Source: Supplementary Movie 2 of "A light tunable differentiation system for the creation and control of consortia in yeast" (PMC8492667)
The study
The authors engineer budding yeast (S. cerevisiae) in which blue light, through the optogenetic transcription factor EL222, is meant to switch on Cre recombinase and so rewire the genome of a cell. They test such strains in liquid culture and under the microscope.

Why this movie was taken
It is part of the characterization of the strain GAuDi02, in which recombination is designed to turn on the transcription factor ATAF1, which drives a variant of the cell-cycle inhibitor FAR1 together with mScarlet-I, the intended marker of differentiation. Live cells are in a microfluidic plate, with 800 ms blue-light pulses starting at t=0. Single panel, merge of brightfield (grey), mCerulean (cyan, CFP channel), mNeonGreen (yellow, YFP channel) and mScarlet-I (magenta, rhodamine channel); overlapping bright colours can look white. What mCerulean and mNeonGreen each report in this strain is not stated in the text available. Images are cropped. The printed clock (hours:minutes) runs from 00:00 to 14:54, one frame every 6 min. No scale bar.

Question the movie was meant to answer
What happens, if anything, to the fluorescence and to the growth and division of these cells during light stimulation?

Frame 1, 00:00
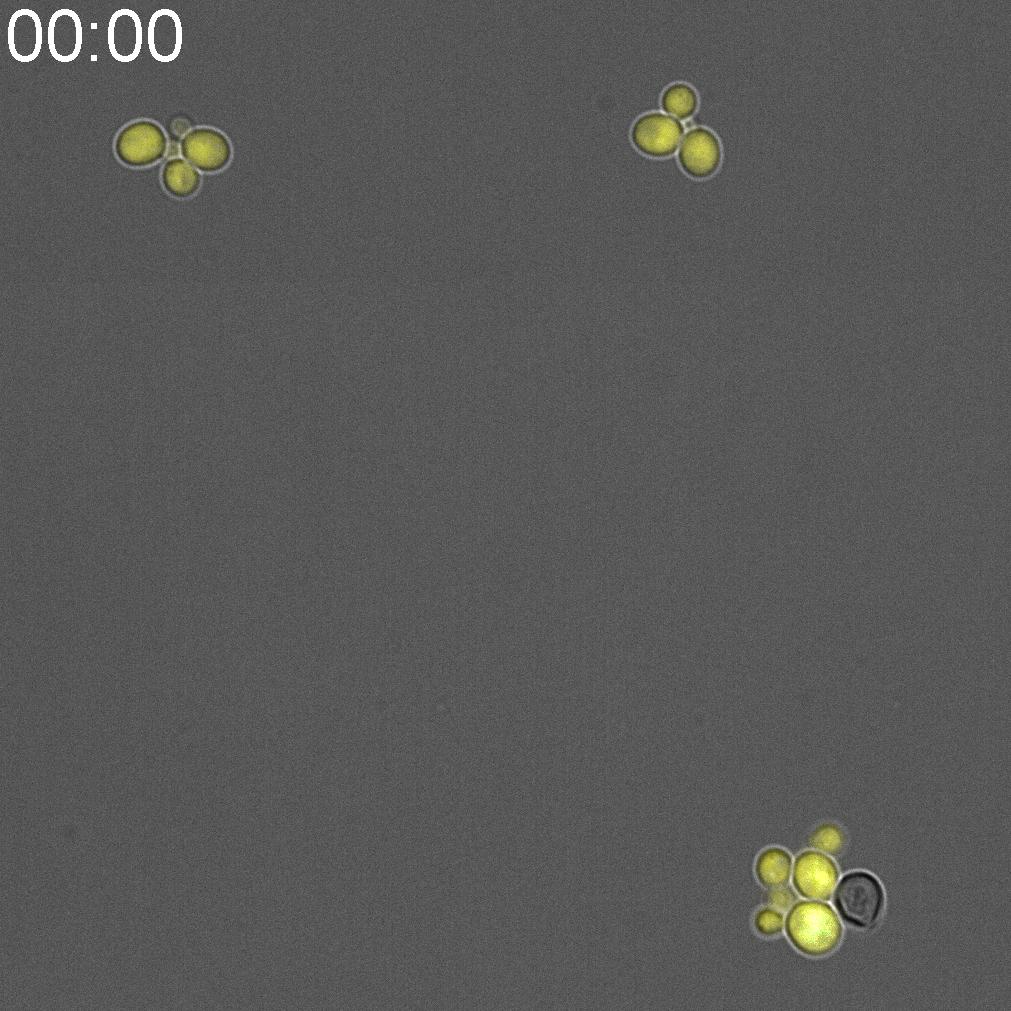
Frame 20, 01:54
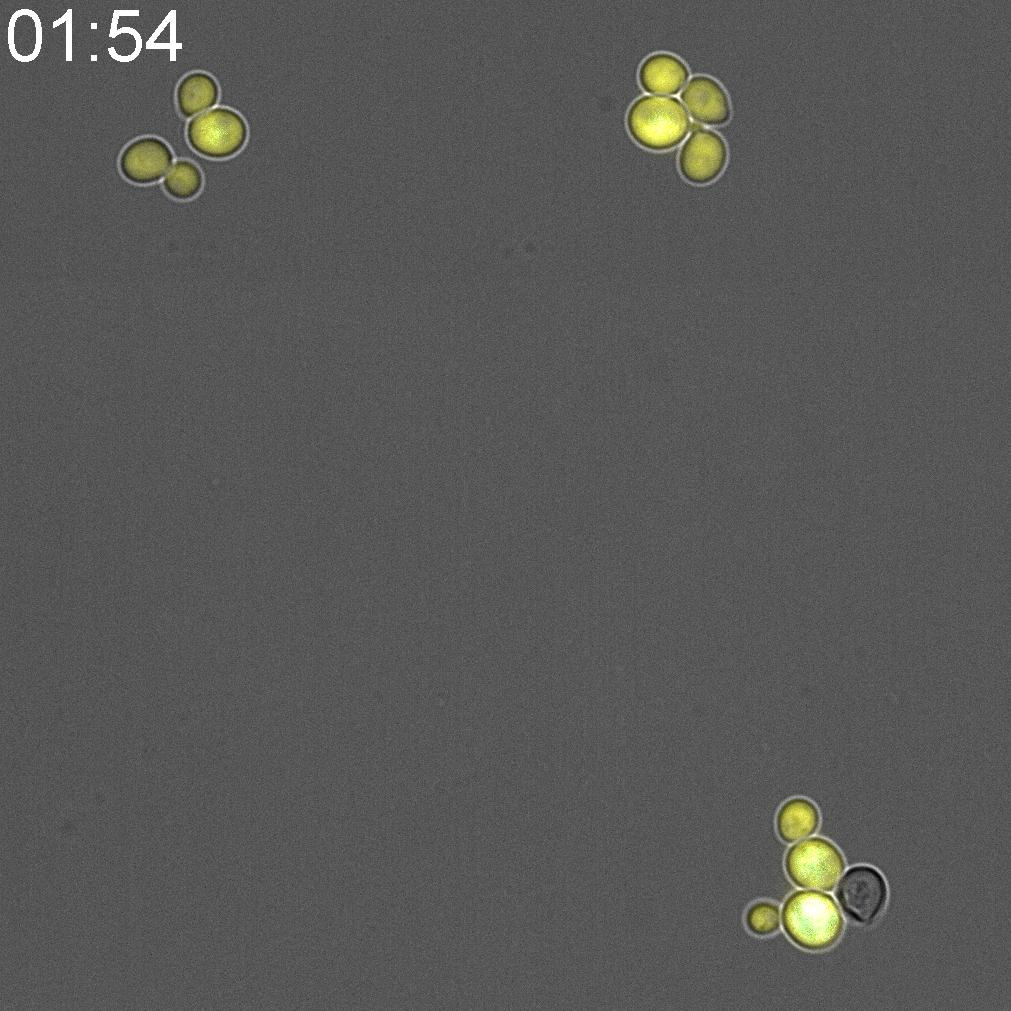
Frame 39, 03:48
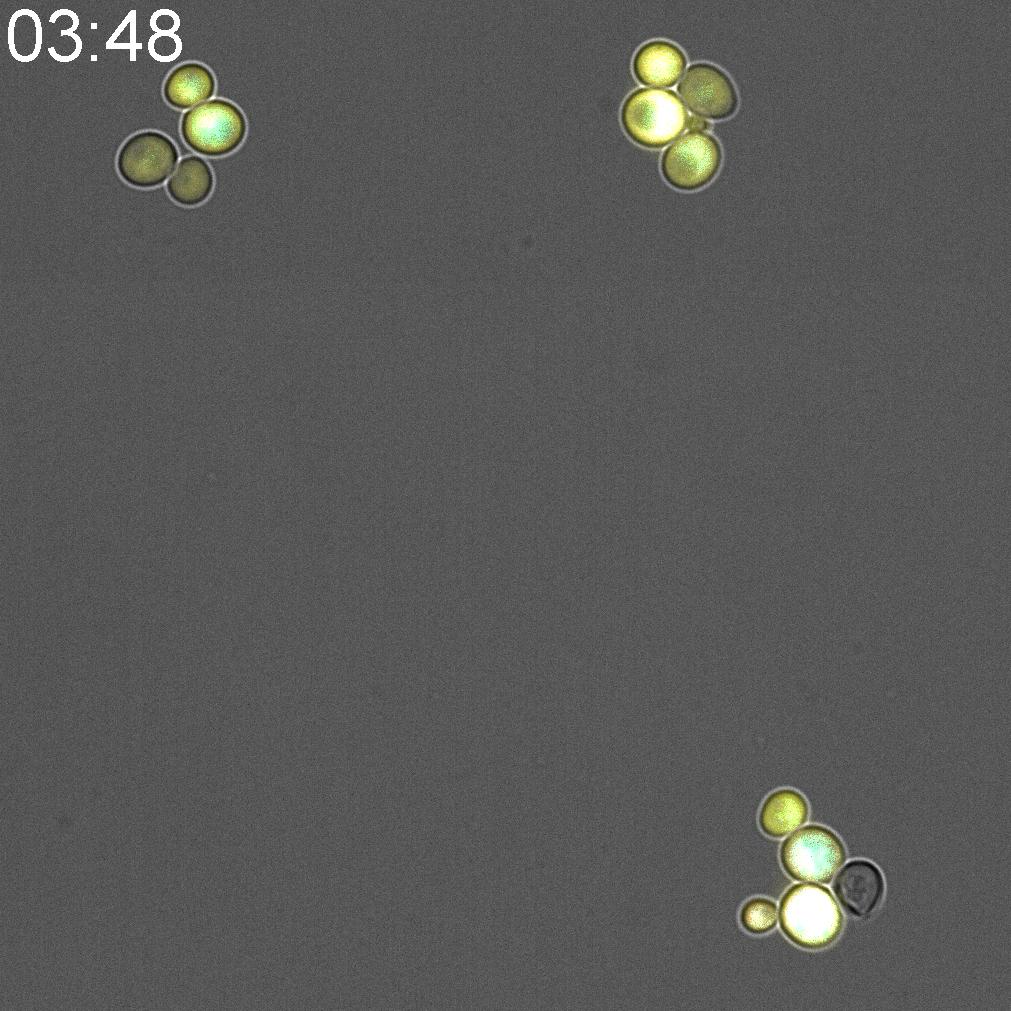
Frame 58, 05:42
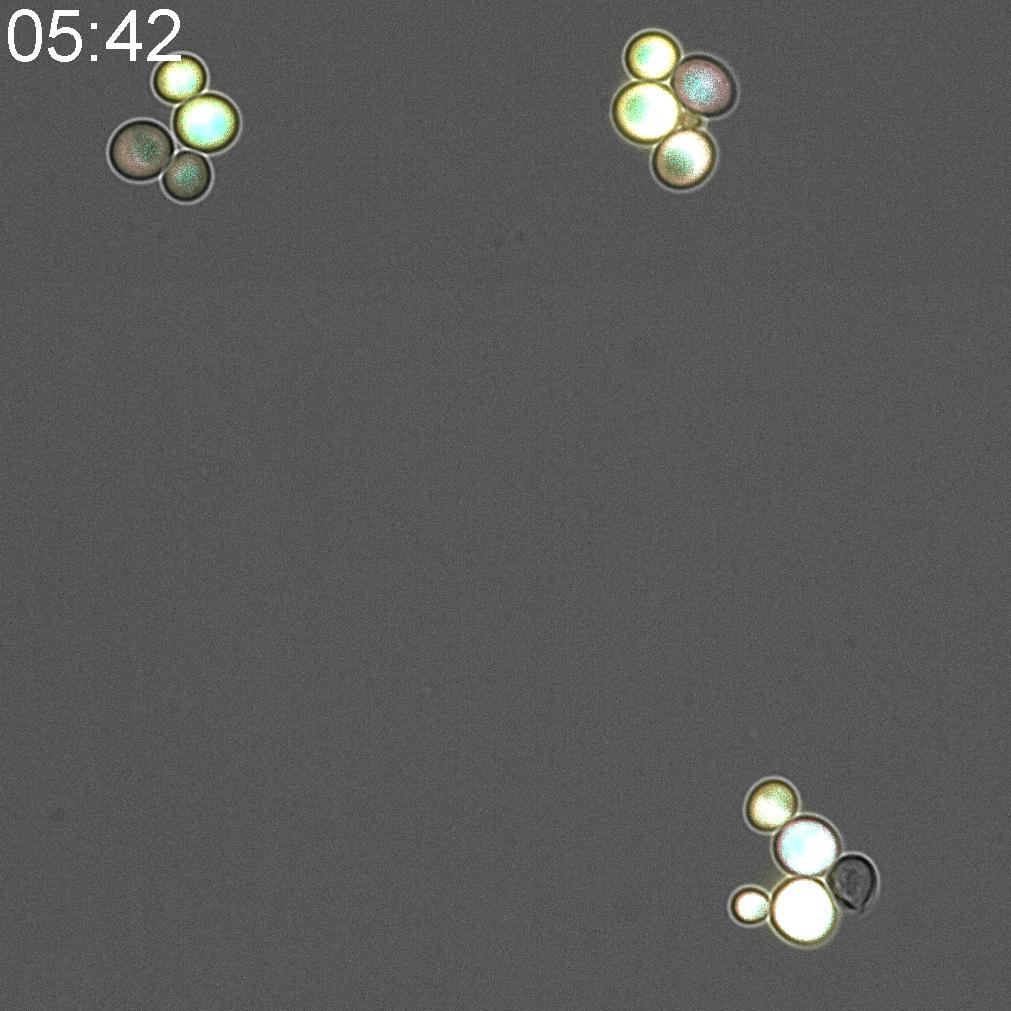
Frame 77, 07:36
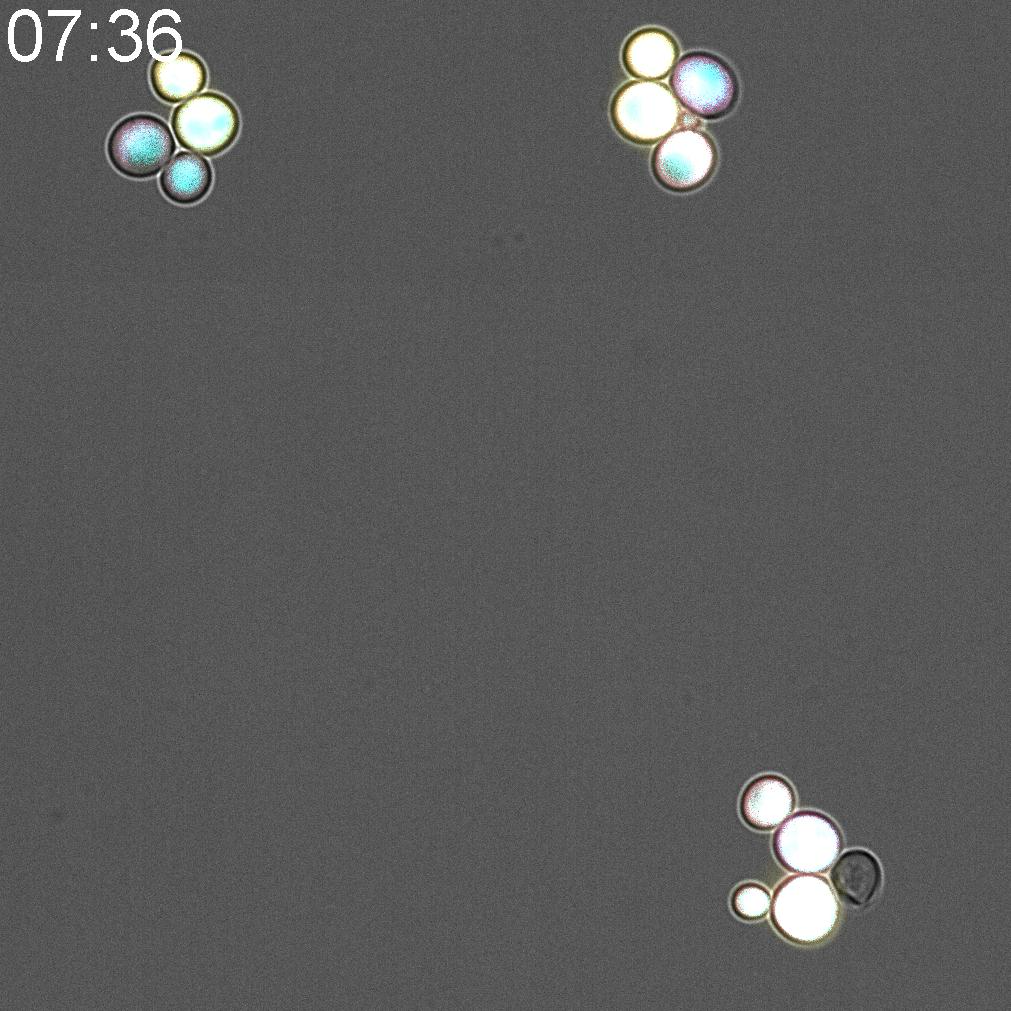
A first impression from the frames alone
Expression gap: mNeonGreen falls hours before mCerulean and mScarlet-I become clear. These three cells dim in mNeonGreen by about 02:30 and stay low in all reporters while enlarging. The later signals become visible only from about 04:20 in the former bud and about 05:10 or later in the pair (seen). If one recombination event removed mNeonGreen and started mCerulean, fluorophore maturation alone would not usually explain a gap of two to three hours (established, applied by inference). There may be separate recombination events, a slow intermediate step, or a temporary drop in reporter synthesis. Cells that keep mNeonGreen gain mCerulean earlier, so loss of one reporter and gain of the other appear uncoupled.

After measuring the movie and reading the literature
Old colour fades before a relayed signal appears
In 3 of 12 tracked yeast cells under pulsed light the green starting label dims one and a half hours or more before cyan and red labels become visible, which the engineered relay between the DNA change and the new labels can explain, although the movie's display hides the true start of cyan.

The deciding tests, raw channels and single-cell PCR of the lox junction, cannot be run on this merged movie. What follows on cause is therefore inference.

Seen: in 3 of 12 tracked cells mNeonGreen dims well before cyan is visible. These are the dim mother D1, her bud D2, and the former bud D3. Cyan appears at 4.3, 4.7 and 3.6 h, with mScarlet-I 0.5-0.7 h later. The dimming is gradual: D1 goes from 84 units at 1:12 to 30 at 5:24.

In the D1-D2 lineage, total mNeonGreen stays within about 10% from 1.5 to 5.5 h while both cells enlarge. Production had nearly stopped and growth diluted the rest. This is one lineage, so one independent event. D3 does not show it: its total rises by half or more after 2.5 h, partly because its outline jumps where it touches neighbours.

The first reader's puzzle rests on one event both ending mNeonGreen and directly starting mCerulean. The paper's circuit differs. Excision starts ATAF1; ATAF1, with a self-activating copy, then drives mScarlet-I and FAR1M-mCerulean. A slow step is built in, and the authors shift their model by 2 h for detection. Separate recombination events are not needed. The relay as cause of this gap is inferred at about 80%.

The length of the gap is uncertain. Cyan begins as speckles, and a censored-noise fit permits a hidden start 0.9 to 2.6 h earlier. Movie 1 has no relay and few pixels dark in both colours, but its slowly diluted old colour makes that a weak contrast.

The first reader also noted that cells keeping mNeonGreen turn cyan earlier. This holds in 7 of 7 scorable such cells, at 1.9-3.3 h; two more were already cyan when tracked. Total mNeonGreen had risen 38-85% over the preceding hour. However, it then slows, to between -9 and +16% over the next 0.5-0.8 h, with clipping biasing these values down. That fits late excision as well as leaky ATAF1 feedback. The authors report such leak and could not separate those cells from excised ones, but at 10-20% of cells, far below 7 of 10 here. I put leak at about 45% and late excision at 30%.

Verdict: a visible gap in three cells, dilution shown in one lineage, and a relay in the source circuit that can explain it. The single-cell colour order is a minor addition, limited to one field, and its meaning is untested.

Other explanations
Dim cells:
1. Display floor alone hides a simultaneous rise: about 12%. For: speckled onset; hidden rise of 0.9-2.6 h allowed. Against: 7 neighbours under the same display become visible at 1.9-3.3 h.
2. Separate recombination for each reporter: about 3%. One floxed cassette is drawn and no lox site at mCerulean.
3. General drop in synthesis: about 5%. D1 and D2 keep enlarging, but there is no constitutive reporter.
4. Bleaching: under 5%. The D1+D2 total is flat and neighbours gain mNeonGreen under the same light.

Seven mNeonGreen-gaining cells:
5. Later excision with a fast relay, perhaps primed by leak: about 30%. For: mNeonGreen rise slows near onset in all 7; residual mRNA and maturation could give the remaining +4 to +16%. Against: L4 goes 717 to 962 from 3.0 to 4.5 h despite clipping.
6. Several cassette copies or one excised sister copy: about 20%; copy number not measured here.
7. mNeonGreen bleed-through into CFP: under 5%. L3 mNeonGreen is 96-104 from 1:48 to 3:36 while cyan rises 6 to 63.

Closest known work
Nearest: PMC8492667 (source, opened): same circuit, relay, leak and detection delay; it differs in plotting population fractions only. Left as new: the order of the three colours in single cells, in one small field.
PMC7997657 (LiCre, opened in passages): says reporters made after excision lag the DNA event and shows progressive mCherry in single yeast cells; no relay and no lost reporter to compare.
PMC13225215 (LiCre kinetics, opened in passages): 4 h allowed after light for reporter expression; no relay.
PMC6194859 (not opened, abstract listing): inherent response delay in positive autoregulation, E. coli.
PMC5646755 (not opened, listing): positive feedback and ON-OFF expression, HIV.

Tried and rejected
Watershed segmentation merged touching cells. One tracker gave no output; another lost D1 and L3 at a stage shift near frame 11; re-seeded in a check. Traced outlines replaced circle radii for totals and confirmed D1+D2 but not D3; outlines still cut into R4 and touching cells. My first wording, that neighbours keep making mNeonGreen after cyan starts, was weakened by a check. B1 and B2 dropped as already cyan when tracked. Movie 1 values after 6.6 h dropped for a failed background estimate.

